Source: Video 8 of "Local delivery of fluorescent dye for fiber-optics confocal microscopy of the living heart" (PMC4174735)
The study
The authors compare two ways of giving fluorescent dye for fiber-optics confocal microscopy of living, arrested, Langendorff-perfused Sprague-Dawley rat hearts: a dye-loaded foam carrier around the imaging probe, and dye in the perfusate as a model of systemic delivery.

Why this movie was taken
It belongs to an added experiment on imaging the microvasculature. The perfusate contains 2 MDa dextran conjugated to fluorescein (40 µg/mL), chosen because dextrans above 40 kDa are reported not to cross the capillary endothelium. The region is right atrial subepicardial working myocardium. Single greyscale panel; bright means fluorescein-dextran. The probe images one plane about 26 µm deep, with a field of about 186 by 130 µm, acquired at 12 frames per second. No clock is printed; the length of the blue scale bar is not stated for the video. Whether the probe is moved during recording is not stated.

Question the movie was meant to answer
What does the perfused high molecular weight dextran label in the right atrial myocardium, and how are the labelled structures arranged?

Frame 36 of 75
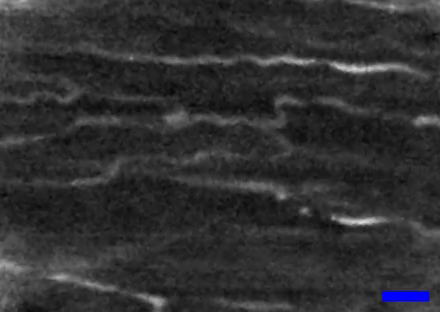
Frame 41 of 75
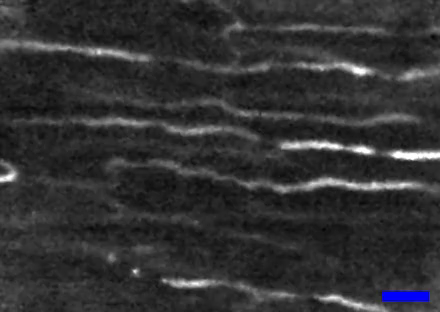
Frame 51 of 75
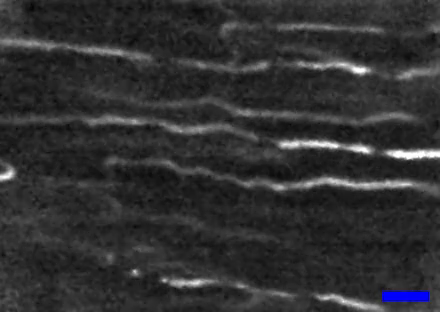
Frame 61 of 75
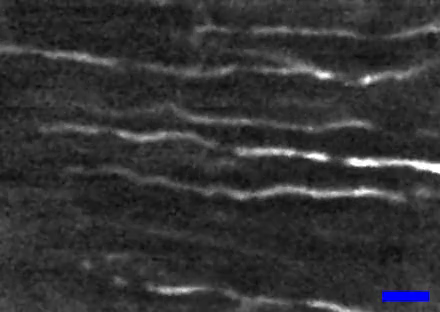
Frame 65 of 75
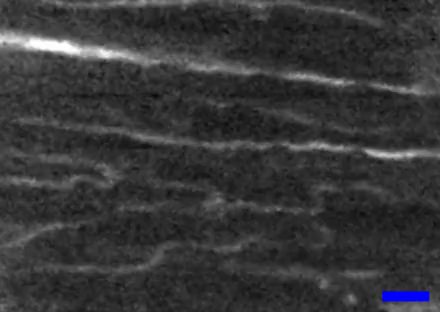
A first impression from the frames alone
Capillary breaks line up across neighbouring vessels in transverse bands. Seen: the notes treat each lumen break separately. During the still period, however, breaks or dim stretches in different capillaries fall at similar positions along the fibre axis. One set includes the upper vessel, a slight dim point in the next long capillary and the gap by the isolated spots. A second includes the thin upper vessel, the upper vessel and the start of the brightest segment. A third includes the upper vessel and the brightest capillary. By eye the bands lie roughly 45-50 µm apart (scale from the stated field width). When the tissue slides in frame 61 they move with it, and in frames 36-39 the first alignment is already visible at another field position, so a fixed optical pattern is unlikely. Inference: independent pericyte constrictions or lodged cells would not be expected to align. A shared cause could be gentle buckling of slack arrested atrium under the probe, which would carry several capillaries out of plane together. Unlabelled transverse structures above the plane (collagen, nerve, epicardial fold) could instead shadow them. Chance alignment of a few gaps is possible.

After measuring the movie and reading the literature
Capillary gaps real; their lining up unproven
In one stretch of rat atrium, five of seven traced dye-filled capillaries have gaps, but once all seven vessels are counted the gaps line up between neighbours no more than chance could explain.

Fluorescein-dextran of 2 MDa should fill the capillary lumen, so a dark break means the dye column is missing, squeezed or out of the imaging plane. The first reader saw breaks in parallel atrial capillaries line up in bands across the fibres and proposed one shared cause. That cause cannot be tested here: there is no depth stack, no second label and no change of pressure.

The breaks are real. In the still frames, seven traced vessels contain 15 deep dips, of which 13 lie in four vessels. Eight in vessels A, B and D were followed while the tissue slid, and the profile matched in 37 of 41 gap-frames. The spotted vessel G matched in only 8 of 20, where it appears offset by 10-20 px, probably because the frame is skewed while the probe moves. Alignment seen in moving frames is therefore weak evidence.

The alignment is not established. Three bands can be drawn 48 µm apart, but vessels C and E cross the second and third with no deep dip. With all seven vessels no test passes 0.05: trace correlation p=0.07-0.37, gap coincidences from 0.051 upward, best band p=0.17. The four vessels that suggested the idea give p down to 0.005, but against the best four of seven in each shuffle they give 0.14-0.76. The best pair goes from 0.037 to 0.29. Planted bands joined by 60% of vessels are found 95% of the time and by 40% only 55%, so a partial band may be missed. One of nine settings in a longer, moving frame gives 0.03. The ventricular dextran movie and an earlier area of this movie show no significant alignment, with few gaps.

Shadowing is unlikely because neighbours in the same bands stay bright, although background falls slightly at two gaps. Vessels do not consistently broaden at breaks, yet defocus without broadening is possible.

The plainest reading is separate interruptions in each vessel. The nearest published case is rat ventricle, where dye stops over a few microns near pericytes found every ~60 µm. Whether pericytes, endothelial nuclei, trapped cells or depth make the atrial breaks is unknown. Gap spacing is not regular: 3 of 9 intervals are 44-50 µm.

The source figures and passages examined mention branches and transverse vessels but no breaks. Transverse banding should be scored low.

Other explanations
Buckling or waviness carrying several vessels out of plane, about 17%. For: A, B and D have deep dips in band 2 and band 3. Against: C and E cross those bands undimmed; no consistent broadening at gaps (1.7-3.0 µm at eight A, B, D gaps against 2.5-3.8 µm in flanks). Mixed: A 401 and D 378 are as wide as or wider than one flank, and confocal sectioning can dim without broadening. Not excluded for a partial band.
Overlying absorber or scatterer, about 4%. Against: C and E in the same bands are not shadowed, and background at most gaps lies within flank values (B 165: 38 against 36-41; D 266: 42 against 40-42). For: background is slightly lower at A 401 (39 against 41-43) and B 385 (45 against 48-50).
Field-fixed optical or frame artefact, under 2%: gaps in A, B and D follow the tissue in 37 of 41 gap-frames.
Coordinated biology, such as a cell or nerve across several capillaries, about 6%: rests only on the selected-vessel statistics; untested.
Within the favoured reading, G's two round spots separated by dark stretches, 11-12 µm centre to centre, look like dye pockets between lodged cells (inference).

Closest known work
PMC5705208 (opened, passages read) is nearest: rat coronary capillaries, one pericyte every ~60 µm with variability, blocks where FITC-albumin falls over a few microns, median 3.6 µm from a pericyte, red cells at 18% of 44 blocks and no leukocytes at 46. Same: local interruption of luminal dye in rat heart capillaries. Different: left ventricle after coronary occlusion, pericytes labelled; passages returned for align, adjacent and neighbour describe no alignment across vessels.
PMC4174735 (source, opened in passages): no gaps described.
PMC4725960 and PMC11976724: seen in search results only, not opened.
Searches for aligned breaks or atrial waviness gave nothing relevant. Left as new: only unlabelled gaps in one arrested atrium without an imposed coronary occlusion; no established transverse pattern.

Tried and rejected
Field-fixed pattern: rejected for A, B and D. Shadowing: disfavoured, with small background drops at two gaps. Fibre-tilt correction: raises the selected subset, and all-vessel results stay above 0.05. Best-subset correction: removes the four-vessel result. Longer traces in frame 40: eight of nine settings non-significant, and a C/E pair of gaps appears between the gaps of B and D. My first draft's regular 45-50 µm spacing: dropped, 3 of 9 intervals. First draft's count of two failed fits in G: corrected to three. Limits: one area, one plane, 15 gaps, hand-placed waypoints, compressed greyscale, D near saturation.

